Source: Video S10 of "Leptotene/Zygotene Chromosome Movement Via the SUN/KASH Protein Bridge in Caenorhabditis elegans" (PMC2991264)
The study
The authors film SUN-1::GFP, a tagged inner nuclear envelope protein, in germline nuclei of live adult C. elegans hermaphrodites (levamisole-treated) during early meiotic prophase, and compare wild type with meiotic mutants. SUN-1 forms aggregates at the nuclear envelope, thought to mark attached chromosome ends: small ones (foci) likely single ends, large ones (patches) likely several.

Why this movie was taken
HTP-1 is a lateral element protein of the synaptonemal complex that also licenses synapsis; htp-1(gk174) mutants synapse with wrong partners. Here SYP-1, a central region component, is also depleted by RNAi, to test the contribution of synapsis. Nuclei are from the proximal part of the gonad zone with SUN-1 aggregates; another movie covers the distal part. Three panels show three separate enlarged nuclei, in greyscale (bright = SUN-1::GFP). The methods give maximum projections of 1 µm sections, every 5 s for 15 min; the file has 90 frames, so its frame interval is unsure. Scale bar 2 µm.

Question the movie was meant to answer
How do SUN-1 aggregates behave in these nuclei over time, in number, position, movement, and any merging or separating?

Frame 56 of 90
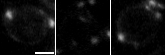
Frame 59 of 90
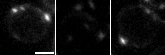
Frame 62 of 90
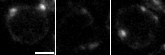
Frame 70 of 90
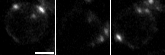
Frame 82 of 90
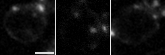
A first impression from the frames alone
A small SUN-1 focus appears to leave one patch, cross the nuclear face, join the other patch and be dropped again. Seen: a dim focus separates beside the left-hand patch (64-67). A dim focus then lies close to the right-hand patch (69-70). That patch next has a distinct small lobe (72), and a dim spot stays at the lobe's site as the patch runs about 1 µm away (74). Small foci beside the patch return at 79 and 82. Inference: this could be one chromosome end, or a small group, handed from one group to another. Partner exchange would be more informative than simple merging and splitting, because it shows that patches are not fixed sets of ends. Identity across the 67-69 jump is inferred.

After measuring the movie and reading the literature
One chromosome-end spot may switch between two clusters
In one worm germ-cell nucleus, a small spot thought to mark a chromosome end is left behind by one cluster and, one frame later, a similar spot lies near another cluster; one moving spot is the more likely reading, but spots also blink in and out here, so it is not proved, and such shuffling is already the paper's main model.

Early in worm meiosis, chromosome ends are pulled along the nuclear envelope, and SUN-1 gathers where they attach. Does a small SUN-1 focus here pass from one large patch to another?

What limits the answer comes first. There is one event, in one of three nuclei. The stacks and a label for a single chromosome end, which would decide it, are not available. In this nucleus dim spots vanish in 10 and appear in 10 of 89 intervals; they coincide twice, against 1.1 expected by chance. So timing alone does not prove that one spot moved.

The start is firm. A small spot merges beside the left patch in 61-63, and a focus is resolved in 64. In 65 the patch moves 1.7 µm away while the focus stays within 0.24 µm. A focus is left behind.

The crossing is a single jump. In 68 the focus is at the left; in 69 that place is empty and a spot of similar brightness lies 1.27 µm to the right. The patches and the nuclear outline are nearly still. Over all three nuclei, vanish-and-appear coincidences number 14 against about 6.5 expected, as fast jumps would give, though shared focus changes could too. The spot's stretched shape in 69 means little, since 31% of isolated dim spots in this nucleus are as stretched. I put one moving focus at about 60%, and two different foci at about 34%.

The end is weaker than reported. In all seven frames 69-75 the focus stays a separate peak, at least 0.80 µm from the right patch. The patch moves off it. Fusion is possible only in 76-78, where they are not resolved, and two foci are present from 81. Which one was 'dropped' is unknowable.

Other movies give context. In six panels of wild type and S9 that I viewed, spots join and leave patches, but I could follow no complete transfer. My automatic count failed in the G311V control and is discarded.

The source paper already holds the idea. It counts fusion and splitting for this genotype and zone (Fig 2), draws a focus joining and leaving a patch (Fig 8), and concludes that ends shuffle through patches. Fig 5 and Fig S5 do not trace a transfer. Later papers report the same merging and splitting. This is one probable illustration of a published model. Seen: one spot left behind and one arriving. Untested: identity, incorporation, and cause. Filming HIM-8 or a ZIM protein with SUN-1 in 3D would settle it.

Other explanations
1. Two different foci, about 34%. One re-enters the left patch (1.05 µm away in 68), or fades from view, while another appears from the right patch (1.46 µm away in 69) or from another depth. For: dim spots blink in and out (10 and 10 of 89 intervals); an appearance in any given interval has about an 11% chance; coincidence in this nucleus is near chance; two small foci exist later near the right patch; sections 1 µm apart, projected. Against: the two have similar brightness and exchange in exactly one interval; pooled coincidences exceed chance.
2. Regrouping of material within the right patch after 76 explains the later foci, whatever happened at 68-69: not excluded, because that patch is unresolved in 76-78 (compatible with either reading).
3. Nuclear rotation, drift, splice, noise, together about 6%: patches and centre are still in 68-69 and no duplicate frames exist.

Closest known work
Nearest: PMC2991264 (source, opened). Same movie and strain, and same idea: ends shuffled through patches by fusion and splitting. It gives counts and a model. What is left as new is only one probable, unproved example of a focus leaving one patch and reaching the side of another.
PMC3591285 (opened, passages): aggregates fuse, coalesce and separate in wild type, sun-1(allA) and syp-2, with rates; no patch-to-patch tracing in the passages read.
PMC3649994 (opened, passages): frequent fusion and splitting in wild type, reduced in spd-3; foci read as single ends and patches as several.
PMC9908027 (opened, passages): 3D tracking of GFP-HIM-8, the label needed for the identity test; no exchange between patches in the passages read.
PMC9983901 (opened, passages): SUN-1 aggregate speeds.
PMC9140367 (opened, passages): review of dynein-driven pairing-centre movement.
PMC3255981: not in the open collection, not read.

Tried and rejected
Automatic transfer count: fires in the G311V control (6) and misses this event; discarded.
Coincidence test: left nucleus 2 against 1.1 expected, so does not prove identity; pooled 14 against about 6.5, open to shared focus changes.
Elongation as a sign of movement: fraction at or above 1.5 rises from 29% (step under 0.3 µm, n = 66) to 54% (over 0.7 µm, n = 39), too common to identify one frame.
Patch flux: left steady (4196 to 4224), right 6266 to 7277 in 68-69; neighbouring-nucleus light contaminates the right one. The right patch's rise goes against rival 1's prediction of a loss, but cannot be trusted.
Merging and splitting of the two large patches at 33-41: apparent change in share, apertures overlap, not used.
Step size as a mutant control: G311V 0.11 µm, but S7 is also 0.11, so it is not specific.
Rotation and drift: rejected.

